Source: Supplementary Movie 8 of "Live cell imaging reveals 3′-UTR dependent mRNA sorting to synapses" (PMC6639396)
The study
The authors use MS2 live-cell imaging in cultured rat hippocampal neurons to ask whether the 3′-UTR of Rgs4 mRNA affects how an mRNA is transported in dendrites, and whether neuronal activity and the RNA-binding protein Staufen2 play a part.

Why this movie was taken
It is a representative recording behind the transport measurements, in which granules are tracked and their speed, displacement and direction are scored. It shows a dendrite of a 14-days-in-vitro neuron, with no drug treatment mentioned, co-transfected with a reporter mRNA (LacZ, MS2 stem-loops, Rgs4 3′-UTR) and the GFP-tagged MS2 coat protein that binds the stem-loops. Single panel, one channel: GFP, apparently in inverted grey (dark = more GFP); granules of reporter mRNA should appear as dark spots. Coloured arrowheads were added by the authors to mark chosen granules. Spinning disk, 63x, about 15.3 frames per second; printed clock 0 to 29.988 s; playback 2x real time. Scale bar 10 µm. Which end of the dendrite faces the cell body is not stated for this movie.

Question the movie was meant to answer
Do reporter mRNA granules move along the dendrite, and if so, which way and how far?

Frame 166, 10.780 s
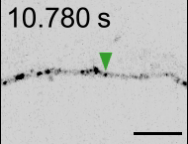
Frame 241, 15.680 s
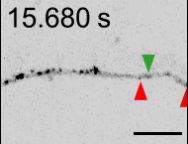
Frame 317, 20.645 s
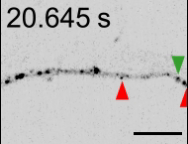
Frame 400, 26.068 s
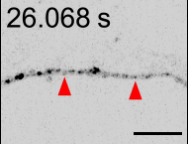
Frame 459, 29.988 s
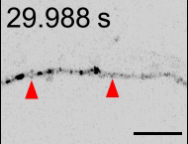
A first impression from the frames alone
Two retrograde granules about 15 µm apart travel nearly in lockstep for about 7 s. The authors' markers put the two granules about 14.6 to 15.2 µm apart from about 22.2 to 29.0 s, while each covers roughly 14 µm. Both move at about 2 to 2.4 µm/s at first and both slow somewhat after about 26.5 s. The leader's change from about 1 to about 2 µm/s (20.6 to 21.4 s) also falls close to the moment the second granule separates from the far end. Docked neighbours stay put, so dendrite drift does not explain it. Two independent dynein-like motors running near the same top speed could give this by chance. More interesting options are a shared moving carrier such as a sliding microtubule or long membrane tubule, or a dendrite-wide signal that changes motor activity. The lockstep breaks at the end, when the second granule backtracks and the leader continues, which argues against a permanent rigid link. The notes mention similar speeds but not the conserved spacing or near-shared onset.

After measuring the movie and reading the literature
Two mRNA granules run parallel, probably by chance
In one recording, two mRNA granules travelled towards the cell body about 15 µm apart at almost the same speed for about 7 seconds; unrelated granules can keep step as well as this, so a link between the two is neither shown nor ruled out.

The test that would show a link, co-imaging of a carrier or of calcium, cannot be done from this movie, and the test that can be done is weak. What follows concerns one pair in one dendrite.

Two reporter-mRNA granules move towards the cell body one behind the other. Tracked from the pixels rather than from the arrowheads, they stayed 15.08 ± 0.36 µm apart from 22.5 to 29.1 s while each covered 14.4 µm. The leader sped up at about 21.1 s and the follower moved off the right edge at 21.3-21.9 s, though it may have started outside the field. At the end the follower turned back while the leader went on. The leader is nearly hidden behind a docked cluster for about a second. The observation is confirmed.

Is the steady spacing unusual? Among 27 other track pairs from this movie and three others, 7 contained a stretch of equal length that was as steady, including pairings of these granules with one that moved the other way at an earlier time. That is 2.4% of all windows, but 17% of those matched for distance. So the uncommon part is that two speeds matched; steady spacing then follows. The windows overlap, the tracks are few, and the pair was chosen after the fact.

Do the speeds fluctuate together? In independent 0.85 s windows they do not (r = -0.26, n = 7). Smoothed tracks do correlate, up to 0.9, but unrelated runs reach the detrended value in 21-29% of windows. I then added simulated granules to real background. Independent pairs with equal mean speed reproduced the measured spacing wander (median SD 0.32 µm, measured 0.30). Rigid pairs usually did not (median 0.10), yet 25% were as variable and 13-25% correlated as poorly. A rigid link is therefore disfavoured, not excluded.

Four other moving granules showed no common response at the onset, which speaks against a dendrite-wide signal, though the faint ones are noisy. Known microtubule flow in neurites is about 250 times slower. None of five other movies showed a comparable pair, two of them checked only coarsely.

Fig. 2c of the paper already plots both lines, without comment on spacing in the passages I read. Run-and-rest transport of single mRNPs is established.

My judgement is two independent runs with like speeds (about 80%), with a shared signal or carrier, neither shown nor excluded, at roughly 8% and 6%.

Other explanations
Shared rigid carrier (sliding microtubule or long tubule), about 6%. For: steady spacing; 25% of simulated rigid pairs look as variable as this one; smoothed speeds correlate. Against: spacing SD about three times the rigid median (0.30 vs 0.10 µm), no short-window correlation, follower reverses alone. Retrograde microtubule flow in neurites is about 0.5 µm/min (PMC9635824) against about 132 µm/min here; this does not rule out rare fast sliding of short microtubules.

Shared dendritic signal that changes motor activity, about 8%. For: onsets within about 0.2-0.8 s, some shared slow change. Against: 0 of 4 other moving granules tracked across the onset showed a common response: green 0.39 to 0.32, faint anterograde 3.0 to 4.3 and 1.7 to 1.4, slow one 0.53 to 0.24 µm/s (the faint ones are noisy, and one did speed up, another slowed). A signal acting on retrograde motors alone is not tested.

Wrong linking of the leader across the docked cluster, about 5%. It is nearly invisible for about 1 s; slopes match on both sides.

Drift, uneven timing or arrowheads alone, about 1%. Docked spots do not share the motion, clock steps are even, pixel tracks agree with the lines without using arrowheads.

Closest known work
PMC6639396 (source, opened): same recording, both tracks in Fig. 2c; spacing not discussed in passages read. Left as new: only the measured spacing of one pair.

PMC10946522 (opened at passages): beta-actin and Arc mRNPs in hippocampal dendrites as run-and-rest walks, mean run speeds about 1.0-1.3 µm/s. Same kind of transport; no pair analysis in passages read. Nearest outside paper for the transport itself.

PMC9635824 (opened at passages): microtubule patches in one neurite flow towards the soma at similar speeds. Same geometry of a common carrier; about 250 times slower and not mRNA.

PMC6890474 (opened at passages): RNA granules carried on lysosomes; co-movement on one vesicle, not at 15 µm spacing.

PMC3718819 (opened at passages): dendritic mRNA velocities; no pair analysis in passages read.

PMC13015778 (abstract only): model of cargo co-migrating with moving microtubules; a lead only.

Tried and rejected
Arrowhead positions as data: replaced by pixel tracks. Circular-shift test on smoothed velocities: r up to 0.9, p near 0 in several settings; rejected because smoothing leaves few independent points and trending series make a poor null. Window correlation as proof of no coupling: rejected after the positive control showed that simulated rigid pairs give values as low in 13-25% of runs (medians 0.40-0.88, but 10-90% range from negative to above 0.85). The simulation assumes speed swings of 0.4 µm/s lasting 0.8 s and Gaussian spots at the measured brightness. Common drift and response of other movers: none shared. Search for similar pairs in movies 1-5: short or loose ones only. Searches for cargo co-moving at fixed separation found no paired mRNA granule report.

